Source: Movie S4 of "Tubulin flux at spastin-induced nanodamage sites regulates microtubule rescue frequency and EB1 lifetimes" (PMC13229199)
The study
The authors use purified proteins, and in other experiments cultured cells, to test how spastin, an ATP-driven enzyme that removes tubulin from microtubules and can cut them, affects the microtubule lattice and its dynamics.

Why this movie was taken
It belongs to a set comparing soluble GTP-tubulin with GDP-tubulin, each at 7 or 12 µM. This is the 7 µM GTP-tubulin case. It is a cell-free TIRF assay: GDP-microtubule extensions were grown from GMPCPP seeds and capped with GMPCPP-tubulin to suppress end dynamics. Soluble tubulin was perfused first, then tubulin together with 10 nM spastin. Left panel: GDP-microtubule extensions (grey). Middle: fluorescent soluble GTP-tubulin (grey). Right: merge, microtubules magenta and soluble tubulin cyan. The authors added yellow arrows. Scale bar 10 µm. A clock reads 60.0 s in the last frame; the first frame shows no clock, and the frame interval is not given here. The labels do not identify the short bright bars in the tubulin channel.

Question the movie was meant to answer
What happens to the microtubules and to the soluble-tubulin signal, where and when, once spastin is present with GTP-tubulin at this concentration?

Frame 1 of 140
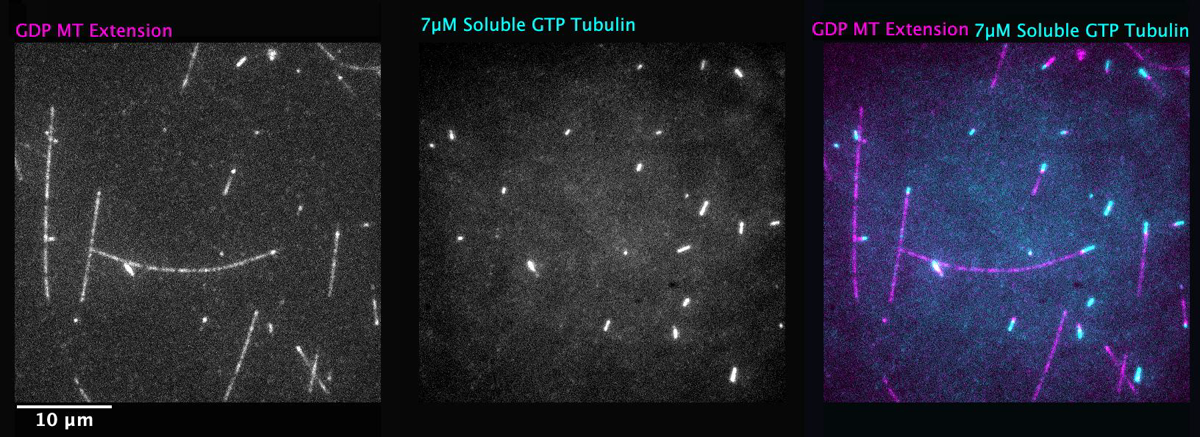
This is a microtubule lattice stripped of its cellular partners. GDP-tubulin is held in the polymer by contacts with its neighbours, and the GMPCPP caps keep it from depolymerizing from its ends. Spastin is known from other work to assemble into ATP-driven hexamers that grip tubulin C-terminal tails and pull dimers out of the wall. If enough dimers leave, the microtubule breaks; if soluble GTP-tubulin fills the gaps first, the lattice may be repaired. Because the extensions and soluble tubulin carry different labels, the assay can separate loss of old lattice from incorporation of new tubulin, both along the shaft and at any newly cut ends.

For now the extensions appear structurally intact: straight or gently curved filaments, the longest about 20 µm, with no clear breaks. Their speckled brightness probably reflects uneven labelling rather than damage. Soluble tubulin is mostly a diffuse haze, with no obvious stretches built into the shafts, so this is a useful baseline for later incorporation. The short bright bars, several at one end of an extension, are probably GMPCPP seeds that share this fluorescence, so they should not be counted as repair. With no clock or spastin label here, the frame cannot show whether the enzyme has arrived.

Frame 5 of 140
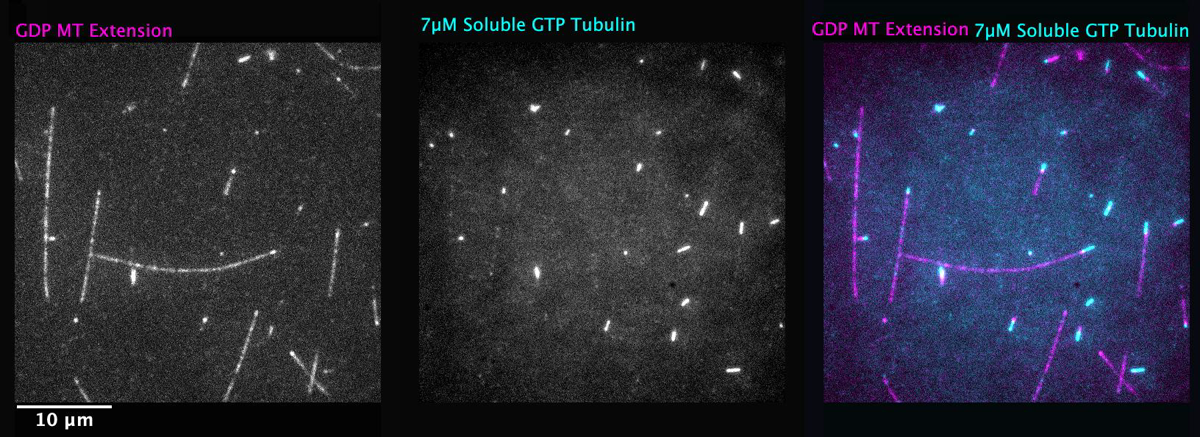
The GDP lattice is holding together: each extension keeps its length over these frames, with no gap opening in a shaft and no end shrinking back. The caps are therefore still suppressing end depolymerization. Any removal of dimers by spastin, if it has arrived, is too small to show.

What moves are short seed-like bars. One appears in open space by frame 2 and keeps changing orientation, while the bar beside the curved extension and another near the lower edge swing round. They are probably loosely tethered pieces pivoting by Brownian motion or flow, not products of cutting, since no extension lost a matching segment.

One refinement to the first note: the straight extension touching the curved one carries a few faint soluble-tubulin spots along its shaft. They were already there at the start and do not clearly grow, so they could be earlier incorporation at lattice defects or loosely bound tubulin, and cannot yet be credited to spastin-driven repair.

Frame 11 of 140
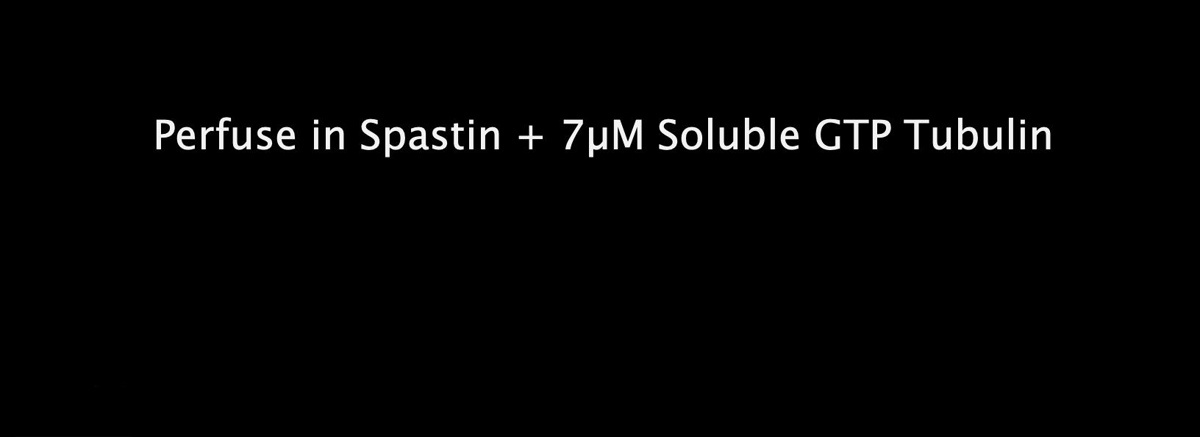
Spastin enters here: the title card marks the switch from soluble tubulin alone to spastin plus the same 7 µM GTP-tubulin, and no microtubules are visible while it is up. It settles what the earlier notes left open: the frames before it were the spastin-free control. The extensions kept their length there, so the capped GDP lattice persists in soluble tubulin, but the control is very short: only five different images were shown before the last was held still. It says nothing about resistance to the enzyme. Likewise, the faint soluble-tubulin spots on the straight shaft formed without spastin, so only new or brightening spots could be evidence of its action.

Because the nominal tubulin concentration is the same before and after, later breaks or incorporation can be attributed mainly to spastin, although flow during perfusion could also shift or detach filaments. Spastin must probably bind and assemble on the lattice before damage becomes visible, so a lag is plausible. The card does not show how much time passed during the exchange.

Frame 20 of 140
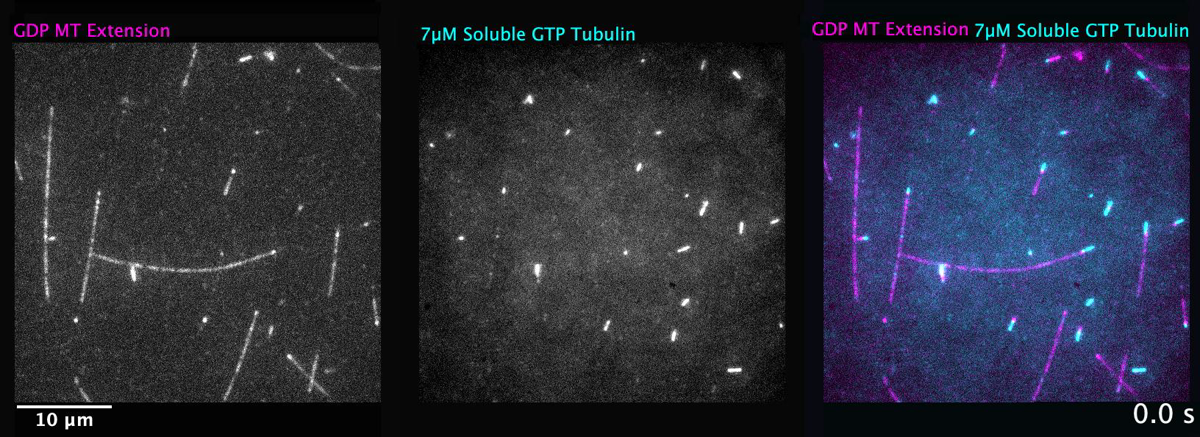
The GDP lattice has come through the solution exchange essentially intact: the same extensions are present, including the long curved one and the straight one it touches, so flow has not stripped them off. The clock reads 0.0 s, making this the starting point for the spastin phase, although when the enzyme first reached the lattice is unknown. If spastin hexamers are already assembling, they have not yet removed enough tubulin to cut a shaft.

The curved extension has a few dim stretches just beyond the bar lying against it, but the same pattern of bright and dim patches ran along it before spastin, so they are uneven labelling and not early dimer loss. The tall extension also keeps its earlier brightness pattern along its whole length. Faint soluble-tubulin spots persist on the straight shaft, with no obvious new stretch of incorporation.

Most bright tubulin-channel bars that touch extensions sit end-on to them, supporting their reading as seeds; the one lying against the curved shaft does not, and that shaft's own seed is at its opposite end. Compact bright spots of extension label at some free ends are probably GMPCPP caps, still in place.

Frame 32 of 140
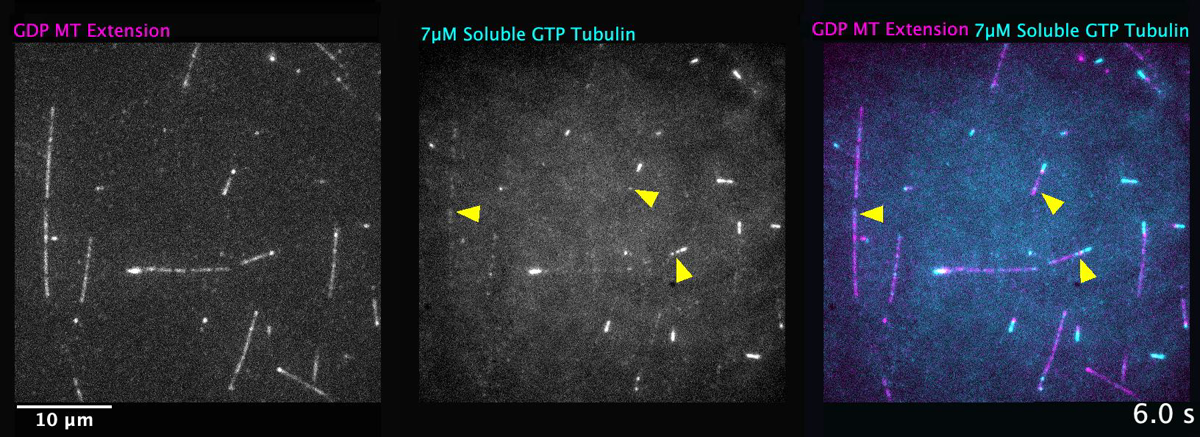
Spastin is now cutting the GDP lattice, within seconds of the clock's start. At 0.5-1 s the curved extension lets go of the straight one and kinks between that contact and the bar lying against it; by 2.5 s the short end has broken off, swings free and is lost. In laser-damaged microtubules such a bend usually comes before a break (PMC7280784), and here too kinking first fits a wall weakened by dimer extraction, though flow or tension may deliver the final break. By 3 s the curved shaft is also parting nearer its seed, and at 3.5 s the straight extension snaps. Its upper part flops over and dwindles to a spot by 6 s, by disassembly or by leaving the TIRF field, while its lower part holds. The bar beside the curved shaft now lies along the shaft's cut end and keeps pivoting there.

Most other cut ends have not collapsed so far.

Soluble tubulin forms more faint spots along several shafts, including the arrowed sites on the tall extension, which from 5.5 s also goes dim there, and beside the curved extension's seed. The diffuse haze brightens only slightly meanwhile, so these spots probably mark GTP-tubulin entering damaged lattice, although surface binding remains possible.

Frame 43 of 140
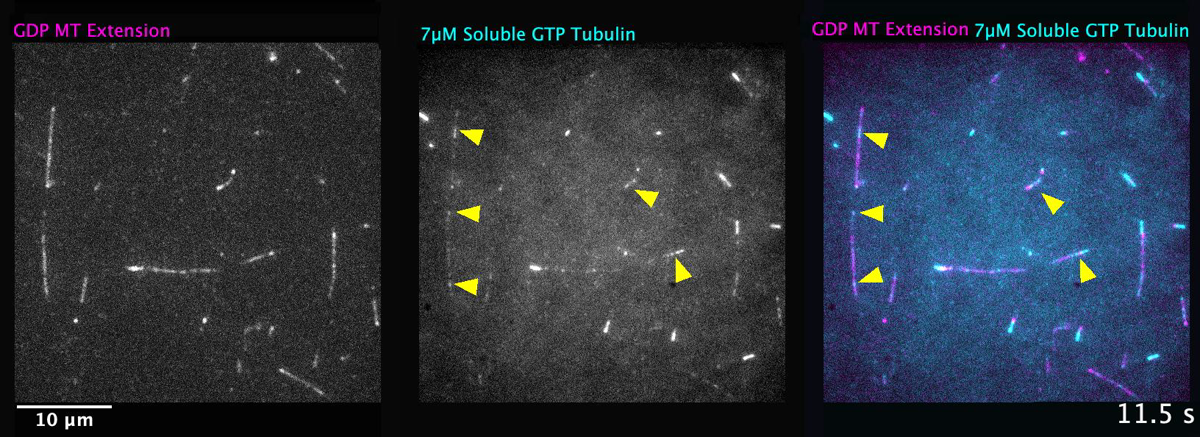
Spastin's damage has spread from isolated cuts to most of the GDP lattice. The tall extension loses the last of its old lattice at the arrowed dim site by 8.5-9 s, where soluble tubulin had already appeared, so incorporation and weakening occurred together there and did not prevent a break. The two parts stay in line until about 10.5 s, when the upper one's tip folds. The lower part then thins over roughly the 2-3 µm next to the cut, dimming to less than half without vanishing, as if dimers or protofilaments were being stripped from a wall that still stands. A soluble-tubulin spot sits near this new end, probably GTP-tubulin slowing its loss, though that is a guess.

Elsewhere loss is faster. The tall extension's short neighbour drops from about 6 to 3 µm of bright lattice between 9 and 10 s, too abrupt for simple end shrinkage, so a segment probably broke off. The upper-edge extension all but vanishes, and the lower central one leaves only a curled remnant.

Seeds and seed-like bars are disappearing too, from about a dozen to about eight. The small arrowed extension loses its seed by 10.5 s, the compact cap-like spot beside it staying put, then bends, while its soluble-tubulin spots become a short streak. This supports incorporation over random background, but surface binding is not excluded.

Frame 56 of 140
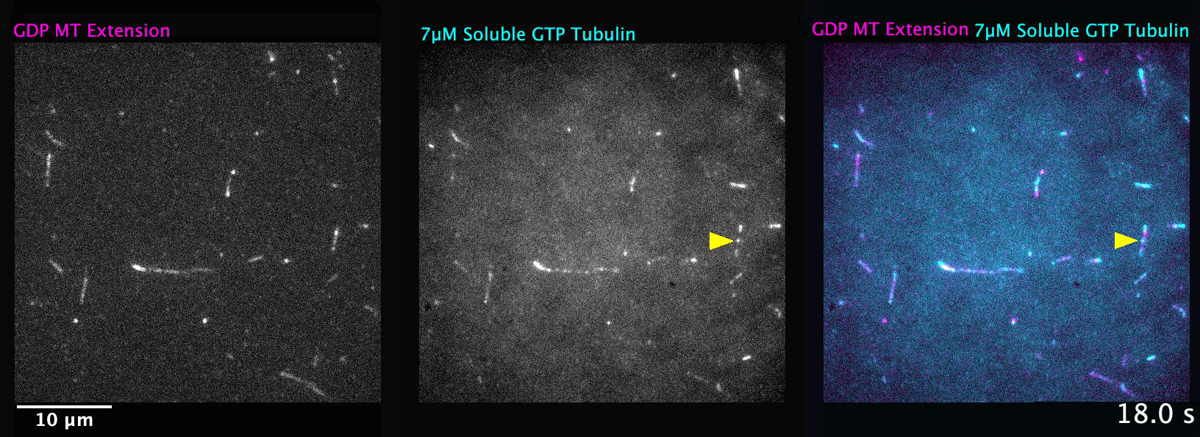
Spastin keeps cutting while soluble GTP-tubulin builds up on the lattice that remains, so damage and incorporation now run side by side. The tall extension's lower fragment breaks up over about 12.5-16 s, leaving a short oblique piece. Its upper fragment holds until about 16 s, then hinges near an arrowed tubulin site and separates. By 17 s the oblique seed-end fragment of the curved extension snaps, and the long vertical extension across the field opens a gap below its arrowed spot, leaving a short stub and a faint remnant. Cuts beside tubulin-rich sites suggest that partial refilling does not reliably save a shaft.

The horizontal middle of the curved extension fares better, keeping most of its length as its tubulin spots become an almost continuous line, although its far part is dimming by 18 s. The sharp angle at its near end is the bright bar pivoting on the cut end, as it has done since before spastin, so it gives no sign that the shaft is softening. The small arrowed extension, bent since it lost its seed, straightens again by about 15 s as its tubulin spots join into a streak, as a repaired wall would, though a pivoting end could look the same. The tall extension's short neighbour also survives with a growing streak.

Tubulin signal persists on fragments as they swing, favouring incorporation over transient binding. Seeds keep vanishing: only four or five bright bars remain, and one leaves its compact cap-like spot behind at 18 s.

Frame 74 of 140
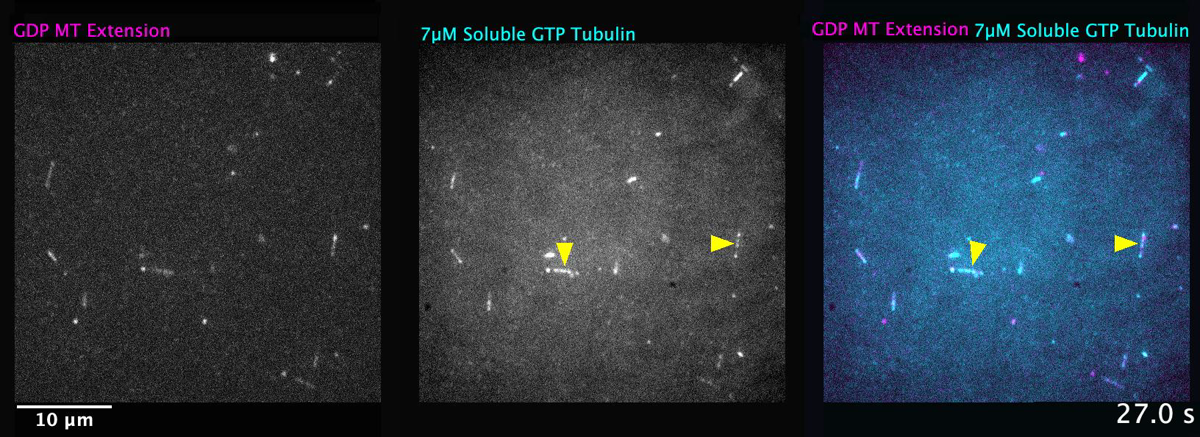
Spastin has now cut the horizontal middle of the curved extension, the best survivor so far, so its nearly continuous tubulin line delayed severing at most. The far segment separates by about 19.5-21 s, hinges and shortens by 22.5 s, while the remaining shaft also loses length. At 24.5-25.5 s the bright bar on its near end swings round, and at 26 s it comes away but stays close by, leaving a compact doubly labelled spot at the shaft's end.

The arrowed middle piece stays behind. Its old GDP-lattice label has fallen to a little over half its starting level, while its soluble-tubulin signal has risen three- to fourfold. This is what dimer exchange would produce: spastin extracts old tubulin while GTP-tubulin fills in. Bleaching may add to the dimming, but compact cap-like spots keep roughly 70-90% of their signal.

The short arrowed fragment near the right edge keeps most of its length and its tubulin spots, and two short pieces of the tall extension also persist with strengthening tubulin label. Others lose out: the tall extension's neighbour is cut again at 21-21.5 s, the small arrowed extension loses its lower capped end by 24-25.5 s, and the last of the curved extension's oblique fragment leaves its site by 26-27 s. Local protection by incorporated tubulin is possible, but clearly incomplete at 7 µM.

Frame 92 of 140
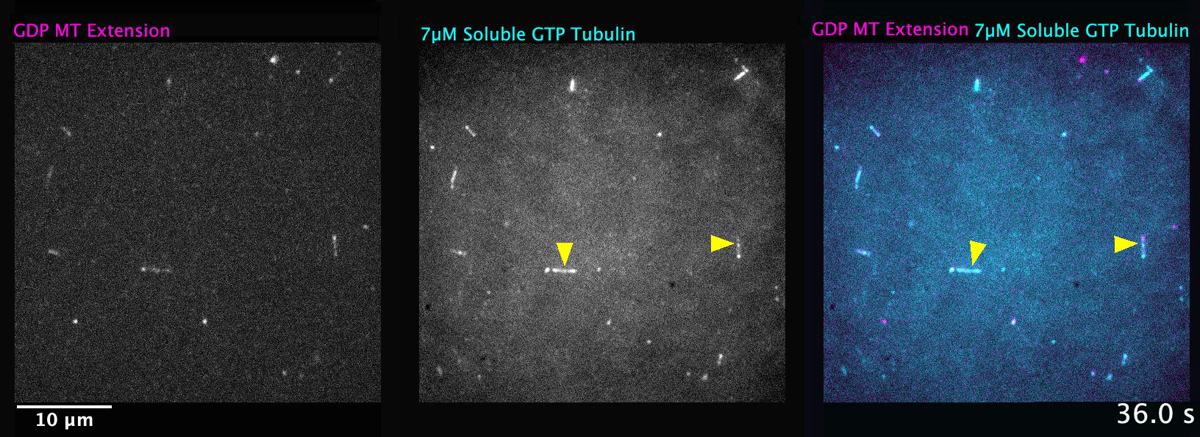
Spastin's visible cutting has slowed, mainly because little long GDP lattice is left to cut. The arrowed middle piece holds its length of roughly 3 µm for the whole 9 s. Its soluble-tubulin streak becomes more even and by 36 s reaches the end that earlier showed mostly old-lattice label. This strengthens the case for stable incorporation over transient binding, with extraction and refilling probably near balance, although new tubulin coating the shaft or adding at its end is not excluded. The arrowed fragment near the right edge also persists, its tubulin spots concentrated toward its lower part. So do the two short pieces left from the tall extension, each about 1.5-2 µm and now brighter in soluble tubulin than in old lattice.

Loss continues elsewhere: the loosened bar near the middle piece leaves by 31 s, as does the short central extension's remnant, and the oblique lower-right piece is gone by 33 s. Some of this is escape rather than disassembly, since a doubly labelled fragment settles near the left side at 28.5 s and stays. Survivors mostly carry soluble tubulin, which suggests protection, but short pieces also offer spastin fewer places to cut.

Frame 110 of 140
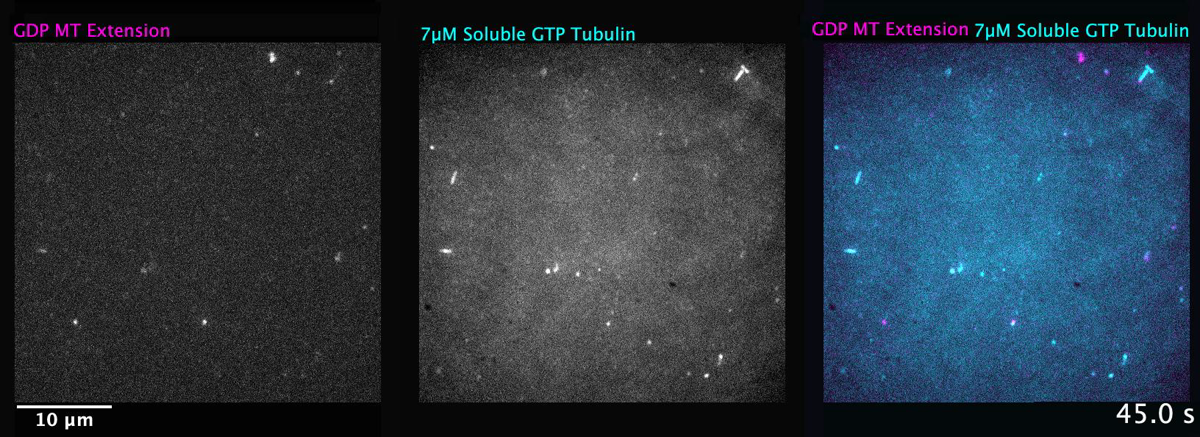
Spastin now severs the tubulin-enriched middle piece, so its earlier stability was a delay rather than lasting repair. By 37 s its soluble-tubulin streak splits into a tilting remnant and a short bright end piece. A gap of about 1 µm then remains, the remnant shortens by 42 s, and by 43.5-45 s only compact, pivoting pieces are left. The apparent balance of extraction and refilling suggested earlier did not last; further cutting or end loss probably tipped it. All the pieces keep their tubulin signal, still favouring incorporation over transient binding.

The arrowed fragment near the right edge swings at 39 s, with both labels still along it, and is reduced by 40.5-42 s to a small remnant, mainly old-lattice label, perhaps its cap.

The two pieces of the tall extension near the left side outlast it. Each pivots about an anchored end and now looks like a seed, with strong soluble-tubulin label and fading old label, but both are GDP lattice whose tubulin has largely been exchanged or lost. The doubly labelled fragment that settled nearby at 28.5 s does not last: it dwindles to a spot at 42 s and is gone by 43 s. A bright bar that had just landed near the upper edge pivots until 42 s and is gone by 42.5 s, so detachment explains some losses, and other bars settle briefly at about 43 s and leave.

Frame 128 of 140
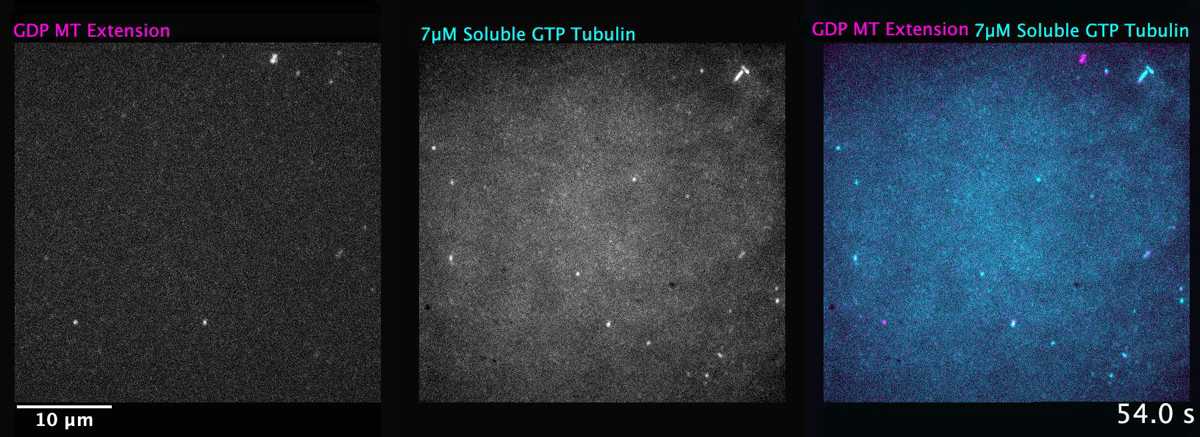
Spastin is now in a mopping-up phase: with no long GDP lattice left, the remaining changes are losses of short pieces. Of the broken middle piece, the dimmer remnant fades out by about 50 s and the compact spot carrying both labels is gone by 52 s, but the end piece severed at 37 s stays as an anchored spot with soluble-tubulin label and almost no old label. Incorporation therefore did not save most of that lattice, although detachment could also remove pieces this small.

The upper of the two short bars near the left side is more informative. It is the last piece of the tall extension's upper fragment, by now almost entirely soluble-tubulin label. It pivots about a fixed point until 49.5 s, then is only a spot from 51 s onward. Because the spot stays put, the bar was probably cut or disassembled down to its surface anchor, so even lattice rich in new tubulin remains open to loss. The lower bar, from the tall extension's lower fragment, also looks shorter at 54 s, but in one frame tilting out of the TIRF field could explain that.

Several cap-like spots and the seed cluster near the upper right persist, so loss is not uniform. No survivor regrows into an extension at 7 µM GTP-tubulin, though one cap-like spot that lost its seed at 18 s has been slowly gaining soluble tubulin.

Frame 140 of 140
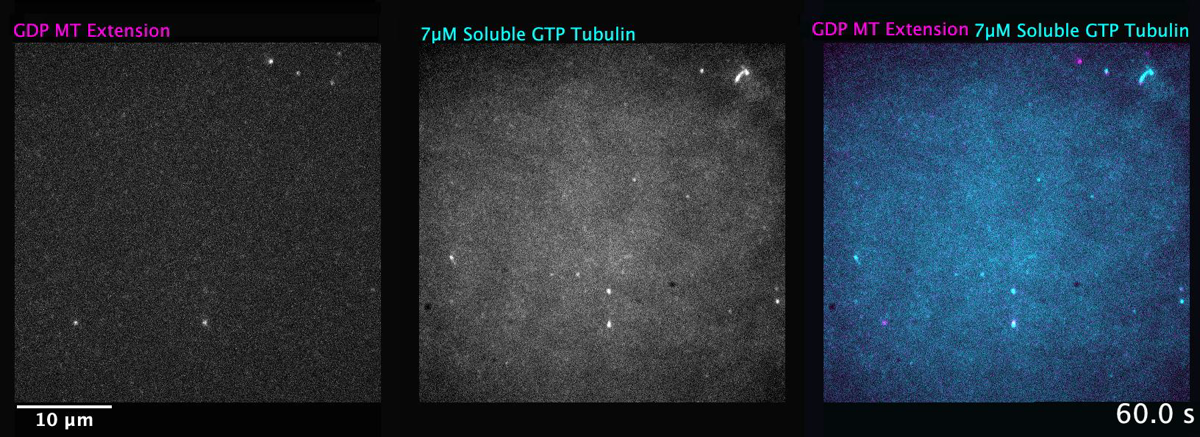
Spastin's destruction of the GDP lattice is essentially complete: by 60 s no extension remains, only compact spots, one short tubulin-rich bar and the seed pair near the upper right. The doubly labelled remnant near the right edge dwindles to a spot by 56 s and is gone by the end, as are most small tubulin-bearing spots at lower right. The anchored spot left from the tall extension's upper fragment also fades by about 57-60 s, through final disassembly, release or bleaching.

The lower left bar, the last piece of the tall extension, regains its length at 55 s and 58-59 s while pivoting, so its shortening at 54 s was tilt, and its short look at 60 s may be too. It is now almost all soluble-tubulin label, the clearest case of new tubulin outlasting the old lattice. The cap-like spot that lost its seed carries more soluble tubulin than at any time since then, with its old label little changed, so slow addition at a stub is possible even though no extension regrows. The upper right seed pair becomes a single bent bar by 58 s, perhaps from one piece moving or softening. A tubulin-only spot appearing at 60 s is probably a drifting fragment or aggregate, not regrowth.

Overall, GTP-tubulin at 7 µM appeared along damaged shafts and probably entered the lattice, but loss outran repair within a minute.

